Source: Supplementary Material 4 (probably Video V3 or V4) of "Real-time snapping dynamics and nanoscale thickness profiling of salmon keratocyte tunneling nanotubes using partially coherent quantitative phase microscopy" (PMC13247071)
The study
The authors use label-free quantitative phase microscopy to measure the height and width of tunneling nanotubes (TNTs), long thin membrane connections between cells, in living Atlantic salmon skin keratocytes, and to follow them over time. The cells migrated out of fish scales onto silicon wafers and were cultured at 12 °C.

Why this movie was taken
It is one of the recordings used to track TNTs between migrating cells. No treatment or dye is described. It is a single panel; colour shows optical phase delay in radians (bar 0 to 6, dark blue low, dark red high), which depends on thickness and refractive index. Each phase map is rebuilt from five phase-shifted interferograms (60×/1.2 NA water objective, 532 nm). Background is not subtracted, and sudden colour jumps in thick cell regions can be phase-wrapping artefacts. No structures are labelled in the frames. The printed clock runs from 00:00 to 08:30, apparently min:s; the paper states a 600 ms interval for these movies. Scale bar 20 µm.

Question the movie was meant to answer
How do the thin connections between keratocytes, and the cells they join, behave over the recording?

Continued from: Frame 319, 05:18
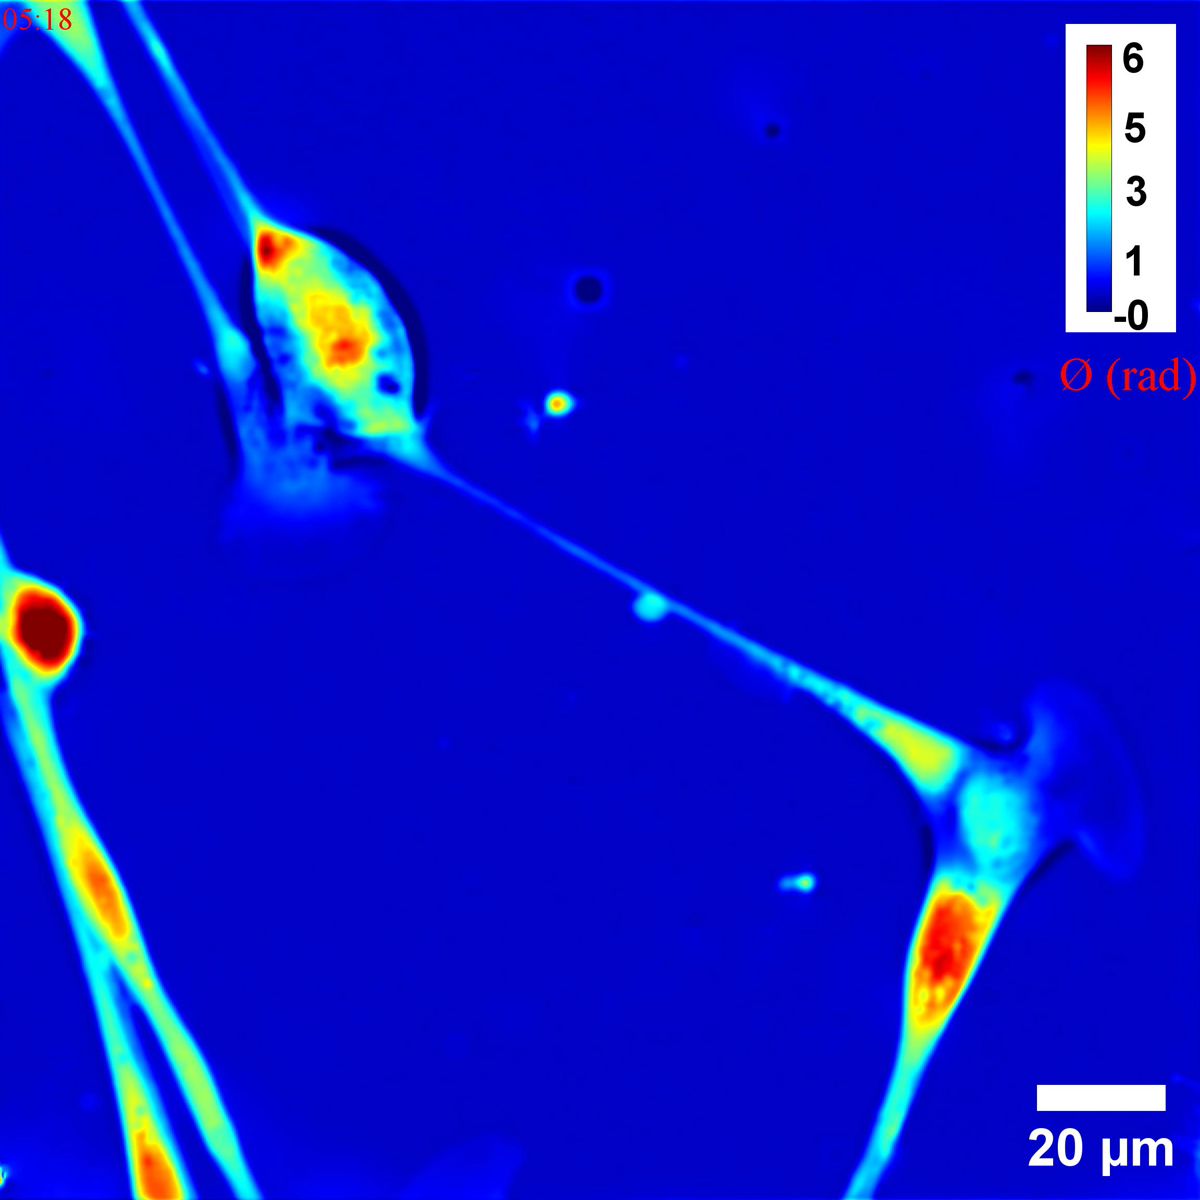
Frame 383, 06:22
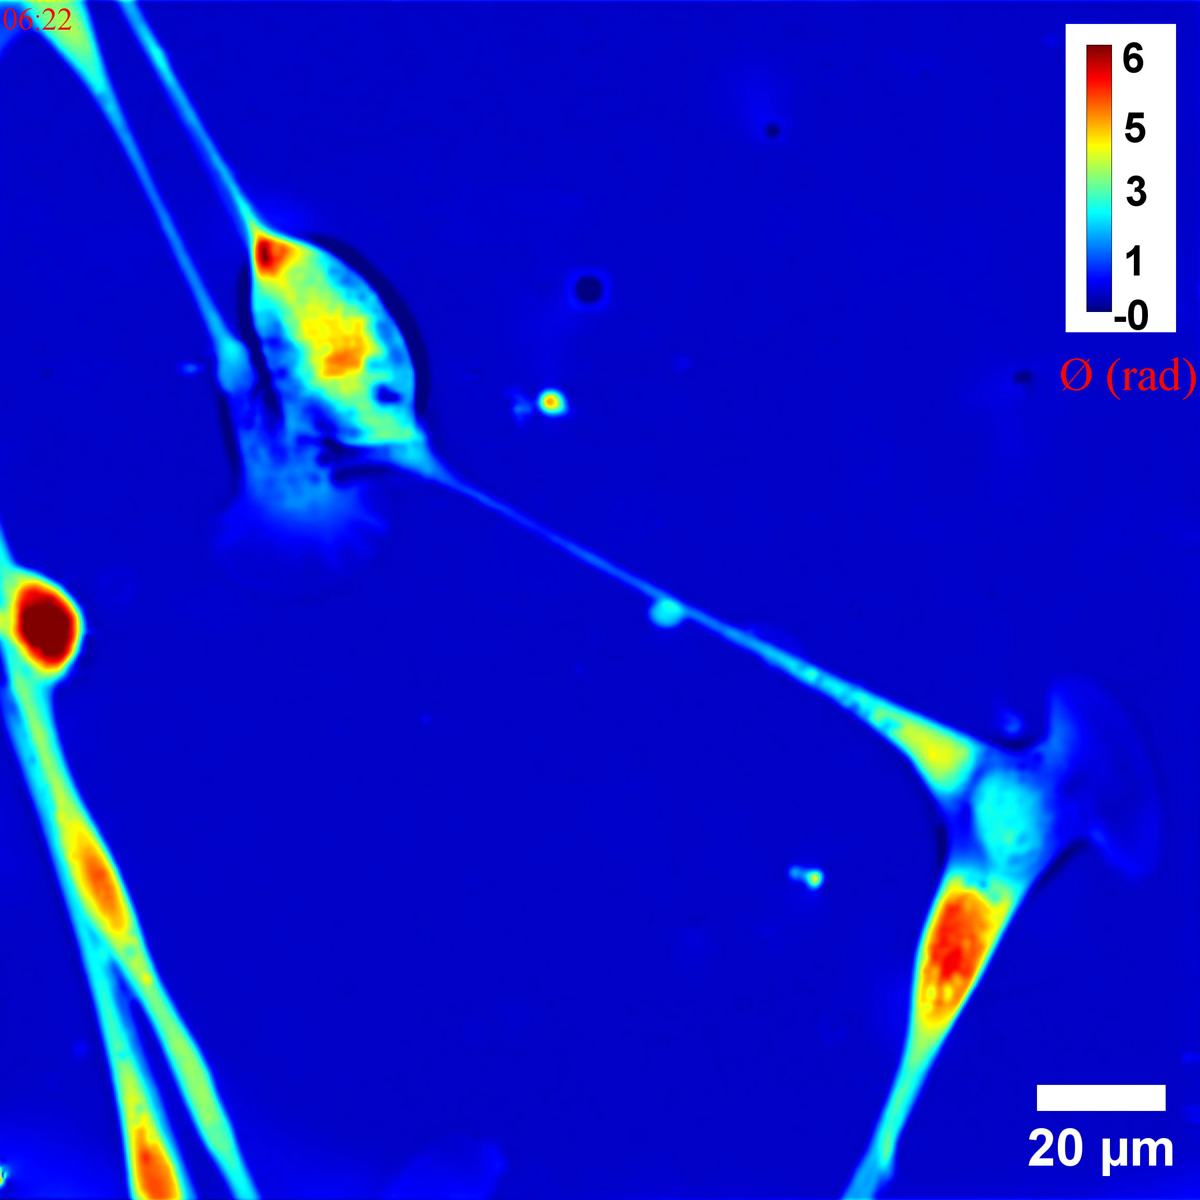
The lower cell takes its thin fin back into the arm while it keeps crawling and towing the bridge. The fin first narrows and gains phase against the arm, then merges with it within roughly half a minute, probably as local actin support fell away and tension flattened the membrane. A fainter fin appears later on the arm's opposite side. The small bump between arm and fan persists, so it is not part of this collapse.

The fan edge, arm and bulge all advance about 2.5 µm, so towing still suffices for the bulge. The thick, probably nuclear region moves only about 1.5 µm, and the tail behind it thins toward a small knot, as if stretched over a held adhesion.

The upper cell slides nearly 2 µm and the bridge swings only about 1°, slower than before, staying straight and continuous. The sheet ahead of that cell advances with a more ragged, finger-like front, suggesting uneven actin protrusion.

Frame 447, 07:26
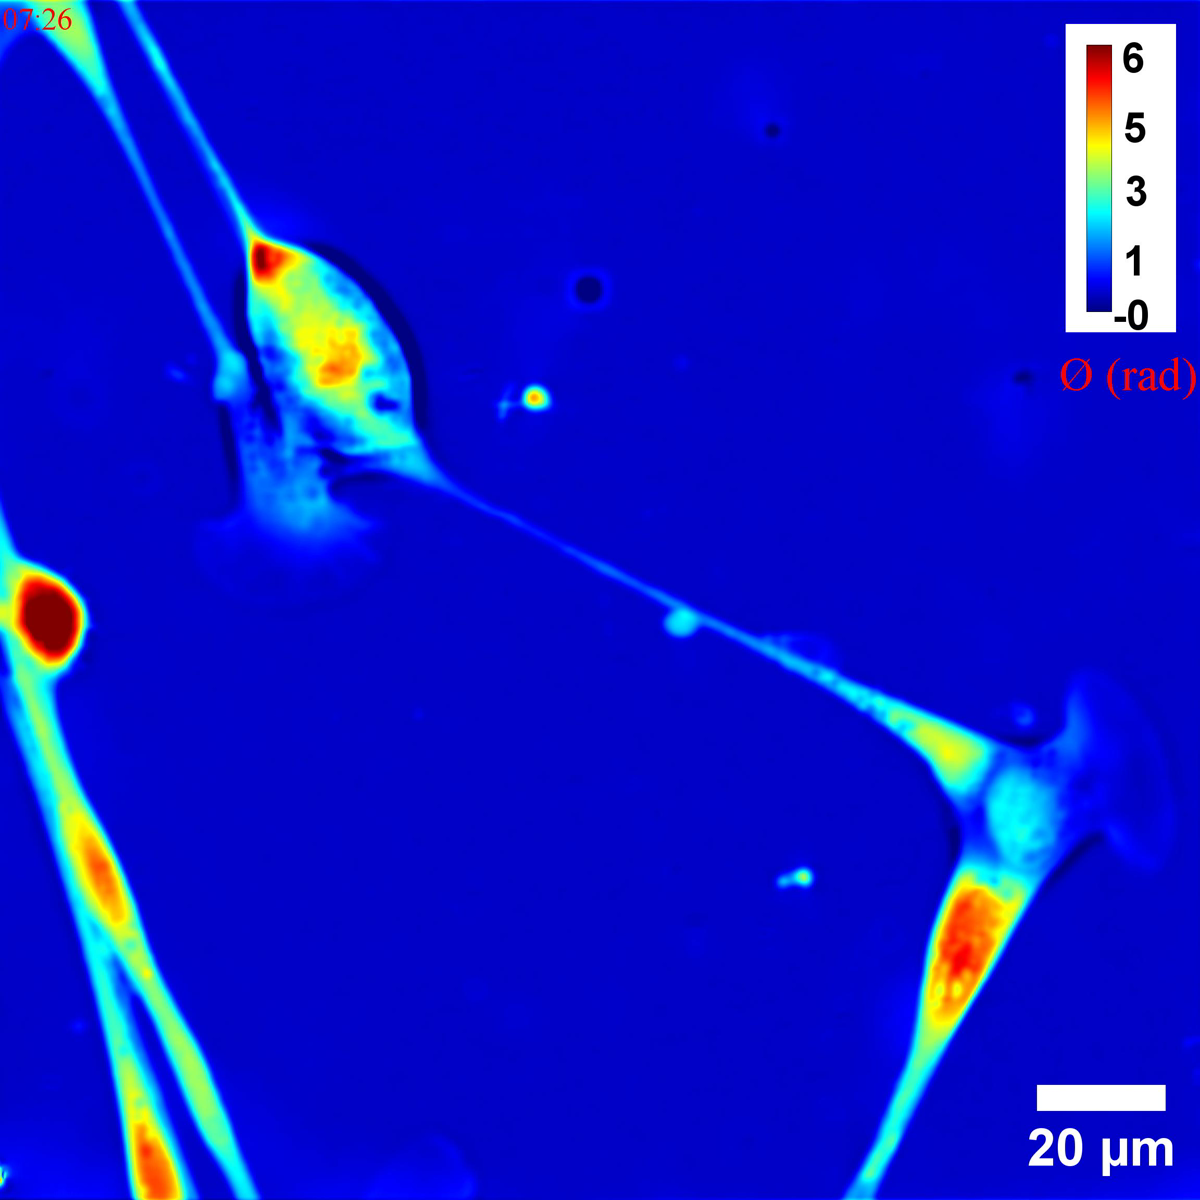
The lower cell keeps crawling and towing the bridge, while a new membrane fin grows on its arm. The fin, only faint a minute ago, widens on the opposite side from the one that collapsed, probably a brief actin-driven protrusion; one sheet shrinking while another grows suggests repeated local remodelling. Fan edge and arm advance about 2 µm, the probable nuclear region about 1.5 µm. The knot in the tail is no longer distinct: it flattened or slid toward the edge of view, so I cannot say whether an adhesion let go.

The bridge stays continuous and nearly straight, swinging about 1°. Its stretch between the bulge and the upper cell lengthens by over 2 µm, more than in any of the previous three intervals, and its thinnest point lies there, so that stretch takes the strain. The bulge shifts about 2.5 µm, close to the arm's step, so towing still suffices.

The upper cell slides at much the same pace, 1.5–2 µm. The sheet ahead keeps advancing: its ragged front spreads sideways into a smoother lobe as thicker material moves up behind, probably protrusions merging as cytoplasm follows.

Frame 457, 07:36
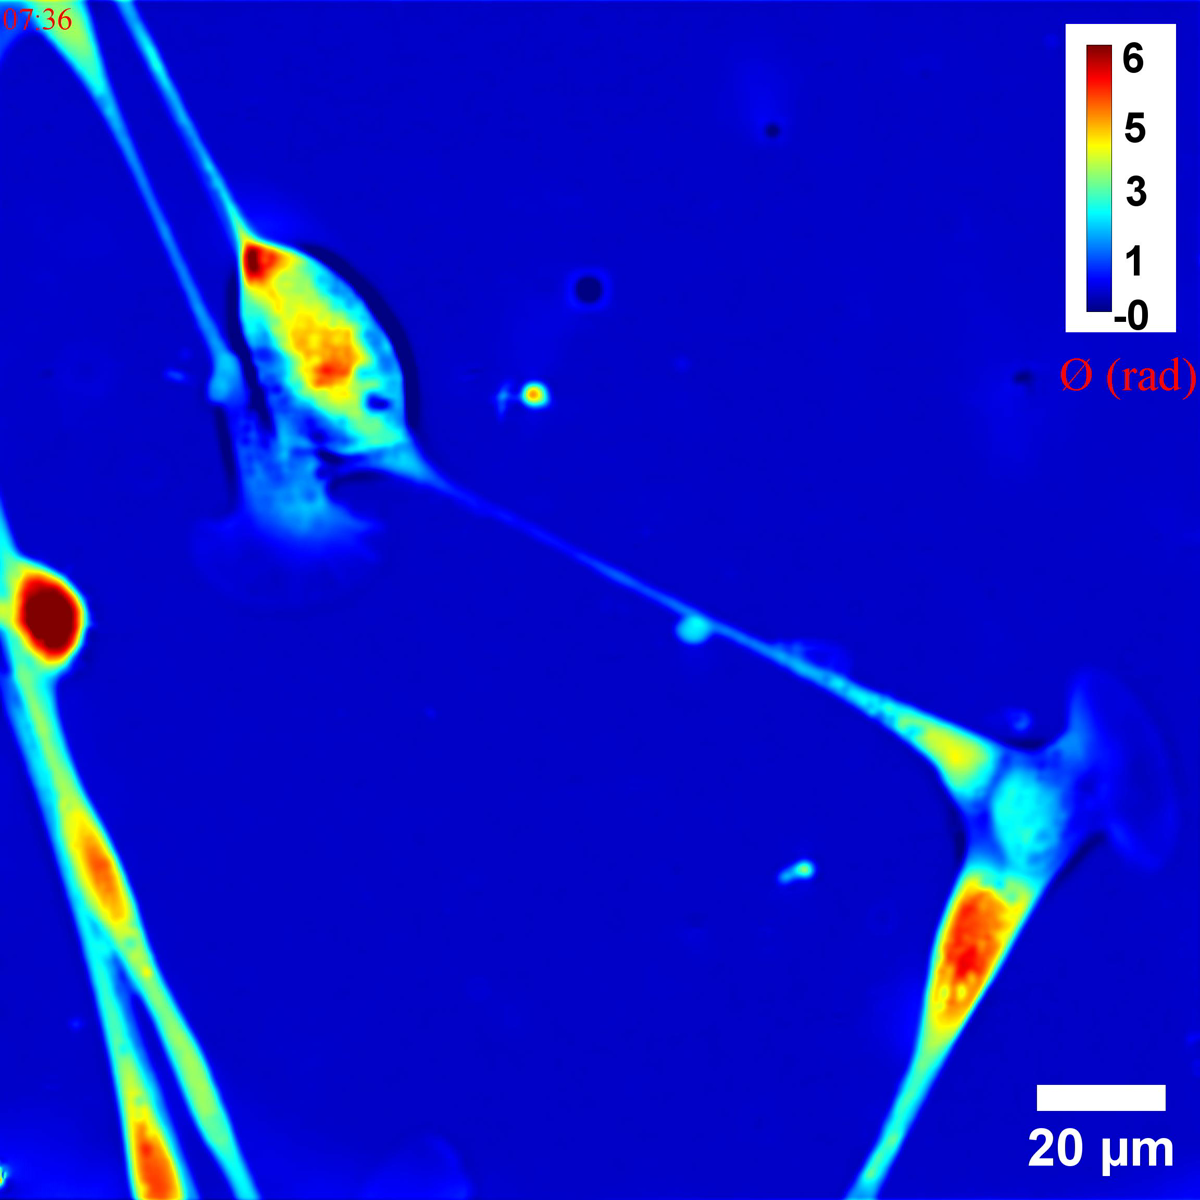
The bridge starts to yield, and the two cells begin to spring apart. For about 8 s they barely move. Then, within 1 s, the upper cell shifts about 1 µm away from its partner, while the lower cell's arm shifts about 1 µm and its probable nuclear region about 0.6 µm the other way; the bulge moves 1.5 µm toward the lower cell. The spindle cells, the rounded cell and the loose debris stay put, and the clock runs on evenly, so the step belongs to the joined pair and is not drift or missing time.

The stretch between the bulge and the upper cell lengthens by 2–3 µm in that second, as much as in a whole minute before. Its thinnest part loses over a third of its phase while remaining continuous and straight. A neck giving way under tension is the likeliest reading; a sudden contraction or adhesion release in the upper cell could also have started it. That cell's thick centre gains phase in the same second, perhaps from rounding up, so the frames do not show which came first. The fan edge hardly advances and the arm's new fin persists, so the lower cell's body has gained on its front.

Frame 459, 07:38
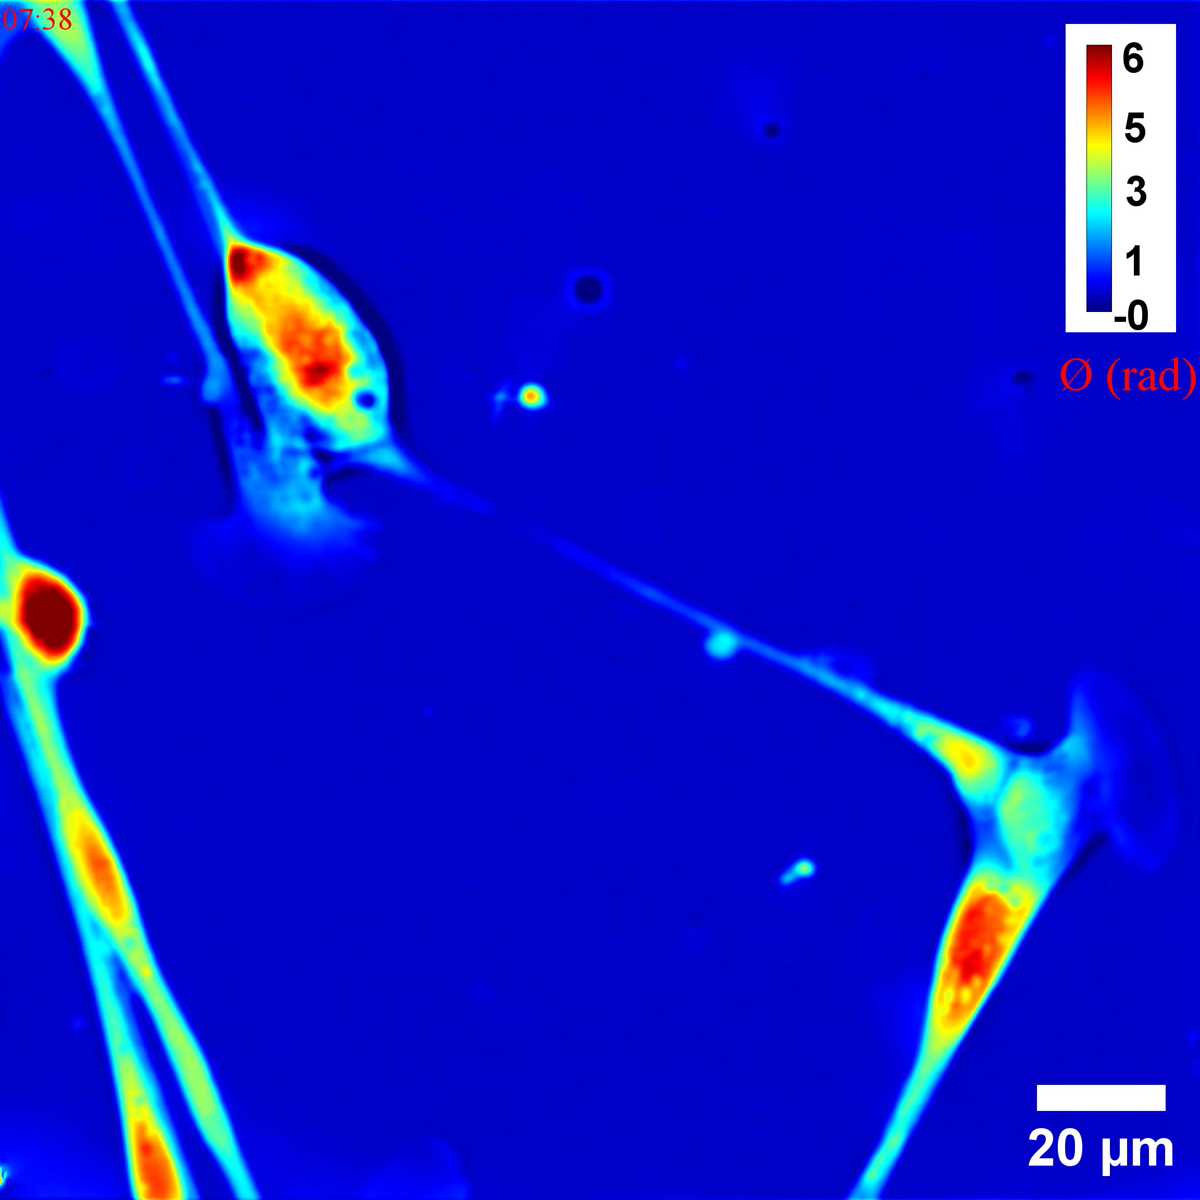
The bridge is giving way near the upper cell. That stretch dims further while still just continuous, then a gap of about 5–8 µm appears between a short stub and the rest of the strand. Either it has snapped or a thread too thin to detect remains. The two sides still line up, so a drawn-out neck that thins and then parts is plausible.

Tension is being released. The bulge moves about 5 µm toward the lower cell, and the outer arm with its fin moves with it, while the base of the arm moves only about 2 µm; the shortening therefore lies within the arm as well as the strand. Towing no longer suffices; elastic recoil does, without cargo transport. The upper cell's corner pulls back about 3 µm and its body about 2 µm, dragging the neighbouring process along. Its thick centre gains phase, probably from rounding up as the pull is lost.

The fan edge, sheet front and spindle cells hardly move, so the recoil runs through the bridge and the two cell bodies while their attached fronts hold.

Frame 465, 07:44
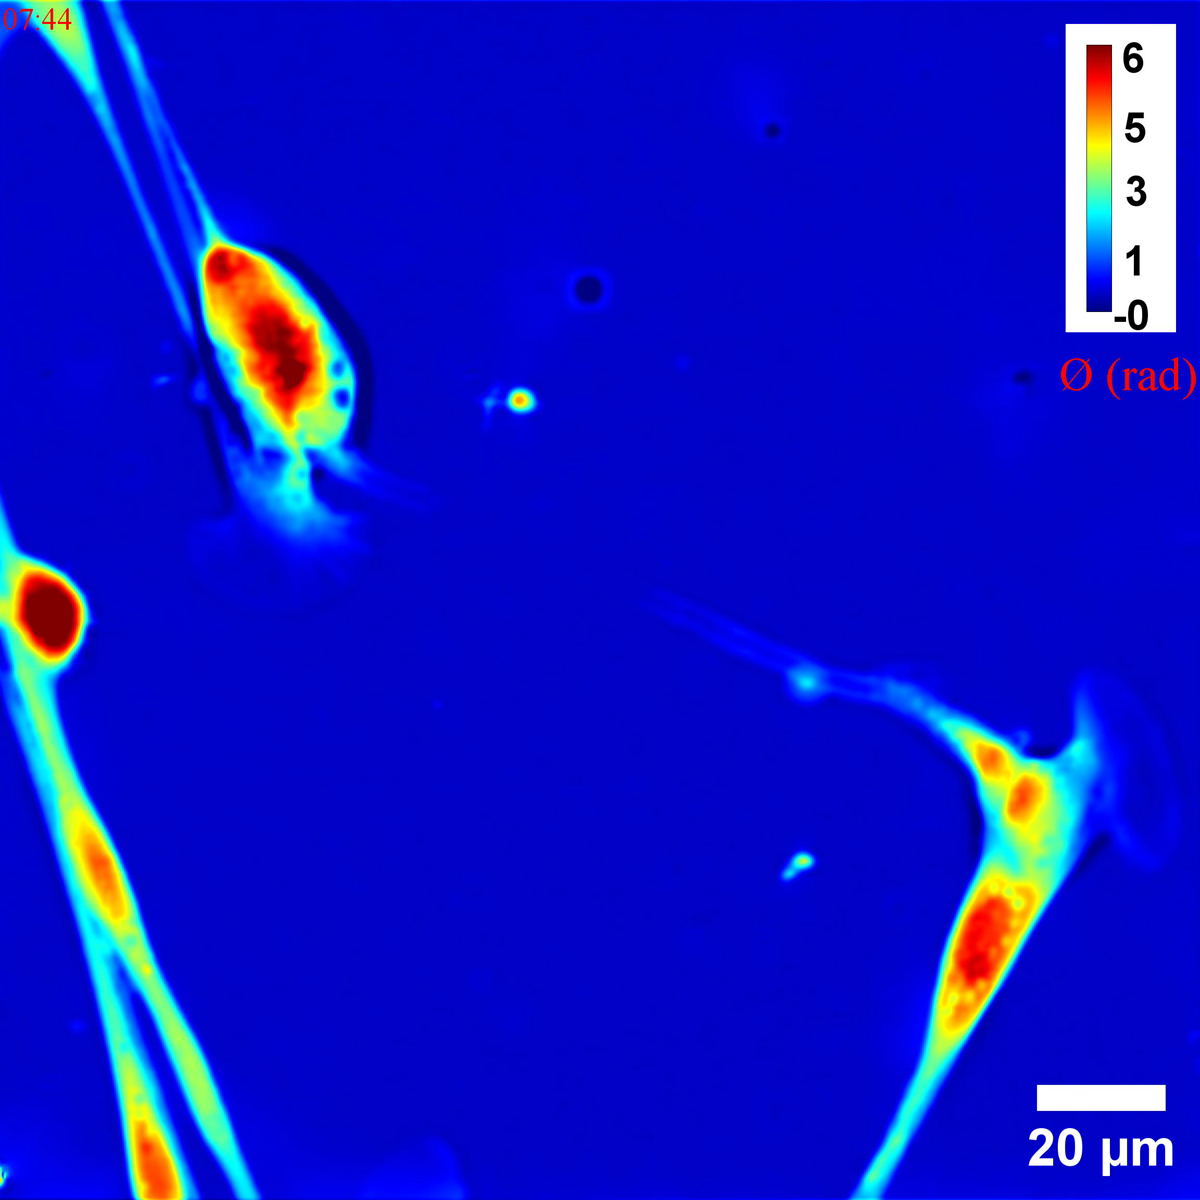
The bridge has broken, and its stored tension is being released into both cells. The gap near the upper cell widens from 5–8 to about 40 µm, so an intact but undetected thread is now very unlikely. The longer remnant stays with the lower cell: its bulge travels about 15 µm toward the arm, at a fairly steady 2.5–3 µm/s that slows toward the end, as expected of elastic recoil damped by the cytoskeleton and surrounding fluid. The arm goes slack and bends, and both remnants blur into doubled lines, probably because they have lifted out of focus.

The upper cell's body recoils by nearly 5 µm and its centre gains phase, while the lower cell gains a second thick spot beside the arm's base; rounding and retracted cytoplasm could explain both. The sheet front and fan edge hardly move, so adhesions probably hold them while less anchored parts spring back.

A second link fails too. The neighbouring process, dragged sideways by the recoiling body, thins just above its knob on the sheet and loses visible contact with it by 07:43. It has probably parted, though the dark fringe beside the rounding body could hide a last thread. The upper cell's second low-phase spot reappears, favouring earlier masking over a shrinking vacuole.

